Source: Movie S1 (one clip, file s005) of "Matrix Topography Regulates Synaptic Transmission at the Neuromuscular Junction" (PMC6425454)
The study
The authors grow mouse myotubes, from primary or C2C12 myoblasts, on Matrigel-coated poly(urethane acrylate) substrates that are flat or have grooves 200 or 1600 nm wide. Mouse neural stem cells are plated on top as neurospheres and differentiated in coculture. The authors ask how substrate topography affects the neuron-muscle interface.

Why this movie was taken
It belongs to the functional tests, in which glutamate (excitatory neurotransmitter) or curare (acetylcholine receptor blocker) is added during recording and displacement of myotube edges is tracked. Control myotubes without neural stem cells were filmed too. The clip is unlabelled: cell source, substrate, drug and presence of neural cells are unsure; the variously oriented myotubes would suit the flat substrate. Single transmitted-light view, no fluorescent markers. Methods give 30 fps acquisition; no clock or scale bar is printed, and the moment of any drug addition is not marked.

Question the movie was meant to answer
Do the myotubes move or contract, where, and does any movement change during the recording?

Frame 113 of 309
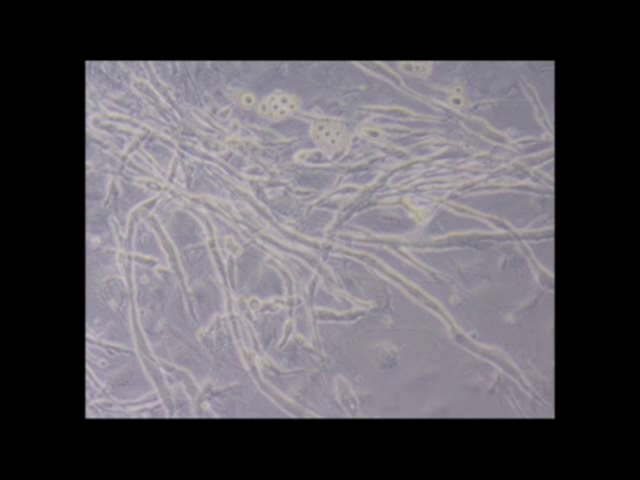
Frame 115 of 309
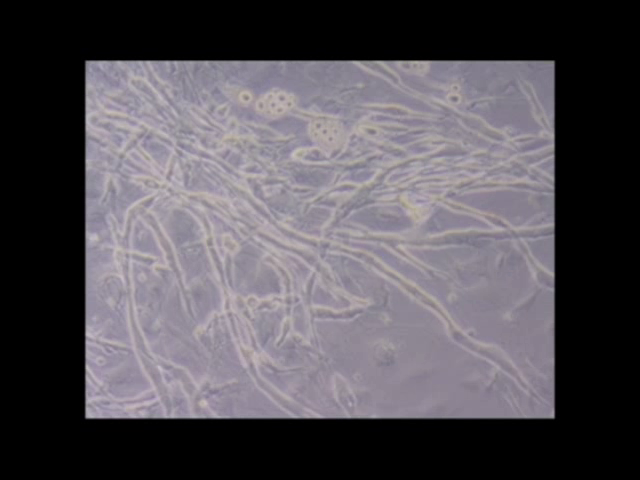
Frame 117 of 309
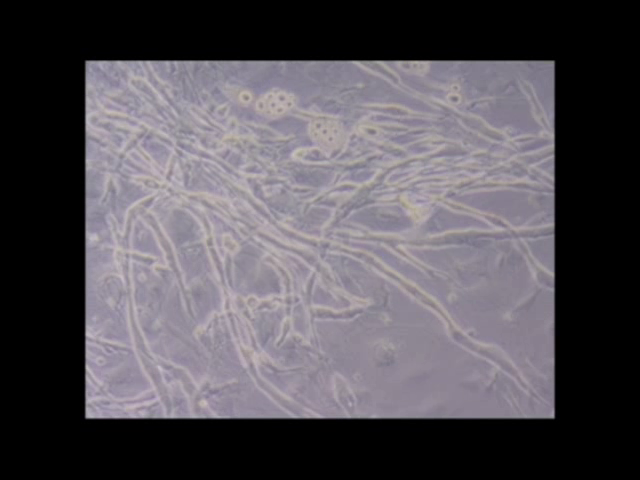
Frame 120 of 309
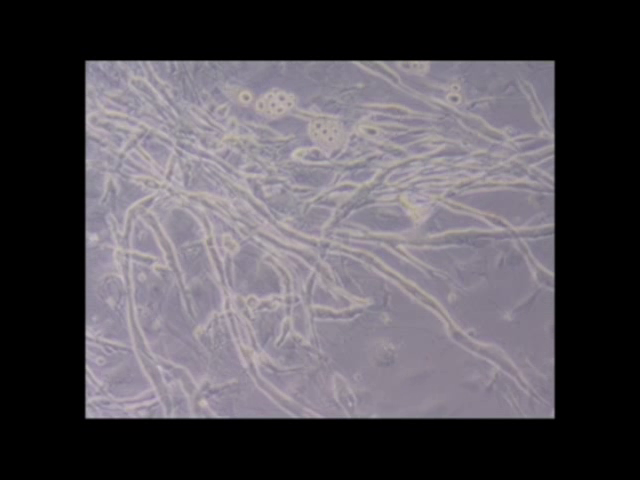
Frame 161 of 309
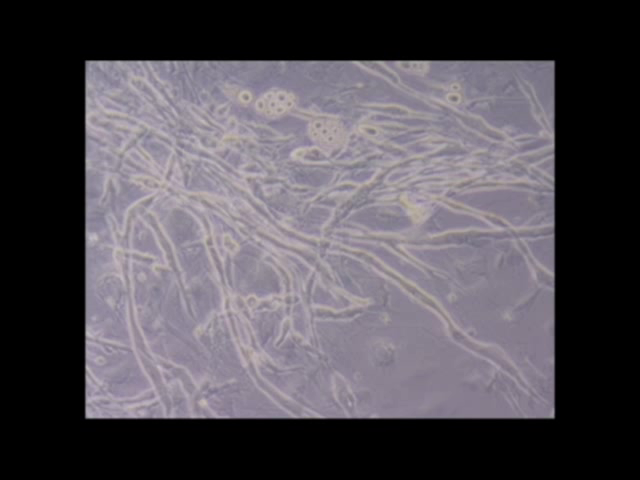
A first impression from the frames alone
A quiet network gives one delayed, near-synchronous contraction without visible relaxation. Seen: no resolvable movement up to frame 113, then a shift and dimming of the whole field by frame 115, further quiet to frame 161, and shortening of many myotubes together between about frames 162 and 186. They stay short until the picture stops renewing near frame 216. Established: a single twitch in cultured myotubes usually relaxes in well under a second, so this looks more like a tetanus or contracture than a twitch. Inference: the delay of about 1.6 s (if playback is 30 fps) would suit an added solution mixing and reaching the cells. Nerve-released acetylcholine is one route; direct action of the bolus on muscle (ions, osmolarity, pH), mechanosensitive calcium entry, or a coincident spontaneous event are others. A sustained shortening is a different readout from the repeated twitching usually taken as evidence of a working neuromuscular junction.

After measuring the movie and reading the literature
Muscle cells shorten and stay short after disturbance
In one movie, probably of curare being added, cultured muscle cells make one sweeping contraction about a second and a half after a jolt of the picture and do not relax while the picture still renews; the cause is untested.

What is missing comes first: the clip is unlabelled, no vehicle control was found, and no receptor test can be run on these files. The cause is therefore untested.

What is seen is one contraction in one clip. After a whole-field shift at frame 114, probably the moment liquid was added, the cells stay still for some 45 frames. Myotubes then pull together. Typical local displacement rises from 0.1 to 2.1 pixels between frames 160 and 184, and none of it is recovered. Cells shorten and thicken without loss of focus. Three points of the first reading change. The culture was not silent before: the central bundle moved between frames 70 and 100. The contraction is staggered over about 0.7 s (at 30 fps), starting at upper right and ending at the left arch; passive pulling may contribute. And since the image renews about every sixth frame and may be held after 216, lack of relaxation is firm for only about one second.

Which drug? File order, with lengths and event times of four other clips, matches the paper's panels and makes this clip primary myotubes on flat substrate given curare, the receptor blocker: about 75% likely. Against it, the plotted arrow lies 0.7 s after the shift. If right, the largest movement in the clip follows the drug meant to stop movement.

Does it repeat? Only in part. Two of three other curare-matched clips (s006, s011) show clean field-wide deformation near the addition; the third (s007) is clouded by focus and flow failure. But s006 and s011 partly return and move at once, without the 1.6 s delay, so the full pattern repeats in none of five. The single glutamate-matched clip, on the same field as s011, shows two small shifts and no comparable deformation. The presumed muscle-only clip returns to baseline but is a weak control.

The paper plots peaks of 100% after the arrow in four of six curare panels and describes only inhibition after a lag. Its score cannot separate a field shift, a twitch and a held shortening. Two coculture studies report halting by curare, with no first contraction in the passages read.

A curare-solution effect is favoured (0.4) over fluid force (0.3), with coincident activity, mislabelling and recoil open. Receptor agonism is known to me only from memory. Vehicle addition, and curare after bungarotoxin, with full-rate calcium imaging would decide. The modest lesson is that this clip alone cannot show nerve-driven contraction.

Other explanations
1. Mechanical or flow effect of the bolus (0.3). FOR: follows a field shift; in s006, s007 and s011 the motion is immediate. AGAINST: 1.6 s delay in s005; shifts in the one glutamate clip leave no comparable deformation. Pipetting force unknown.
2. Spontaneous or nerve-driven contraction (0.15). FOR: local movement existed before the shift, so activity was possible; timing may be coincidence, n = 1. AGAINST: far larger than the earlier movement and no relaxation.
3. Glutamate-evoked contraction through wrong file identity (0.1). FOR: unlabelled; arrow differs by 0.7 s from the shift. AGAINST: file order and four other timing matches.
4. Recoil or detachment of the sheet (0.05). FOR: no return, sweeping front. AGAINST: cells thicken and many ends appear held; not excluded.
5. Focus or stage artefact (below 0.03 for s005). AGAINST: stable sharpness, directional local shortening. It remains plausible for s007 (sharpness 6.26 to 5.94; p95 flow values of 35 and 18 px at 73-85 are failures).

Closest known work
Nearest opened: PMC6425454 (source), same clip; plots the burst but describes only inhibition. PMC6444989 (opened): mouse muscle rings with motor neurons; 25 uM curare halted twitching, no first contraction in the passages read. PMC7599749 (opened): 8 uM tubocurarine gave immediate halt, then irregular spasms on recovery; no initial sustained shortening in the passages read. PMC6319706 (passages opened): d-tubocurarine treated as an antagonist of muscle receptors. Agonist action of curare on embryonic muscle receptors is recalled from memory; three searches (22, 30, 37) did not find it and no such paper was opened. Left as new: at most one unlabelled clip of a spreading shortening that does not relax for about 1 s.

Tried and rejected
Whole-frame phase correlation was captured by the fixed border; replaced by local flow. Flow from 118 to 160 gave false motion in the featureless lower right; a texture mask and reference 160 were used. Defocus rejected for s005 by sharpness. Complete prior quiet rejected. Exact synchrony rejected. Claim that all four curare clips show the same event withdrawn: s007 is doubtful and timing differs. Quieting after the event is not used as evidence in s005, since frames 142-160 were already still and later frames may be held; s007 also moved slightly again at frames 225-231. Folder other3 was preloaded, only frame-differenced, and not counted. s017 is mapped by file order only, with different optics and aligned texture although it should be flat, so it is a weak control. s001, s003, s009, s010, s012, s013 were not opened (limit of five).

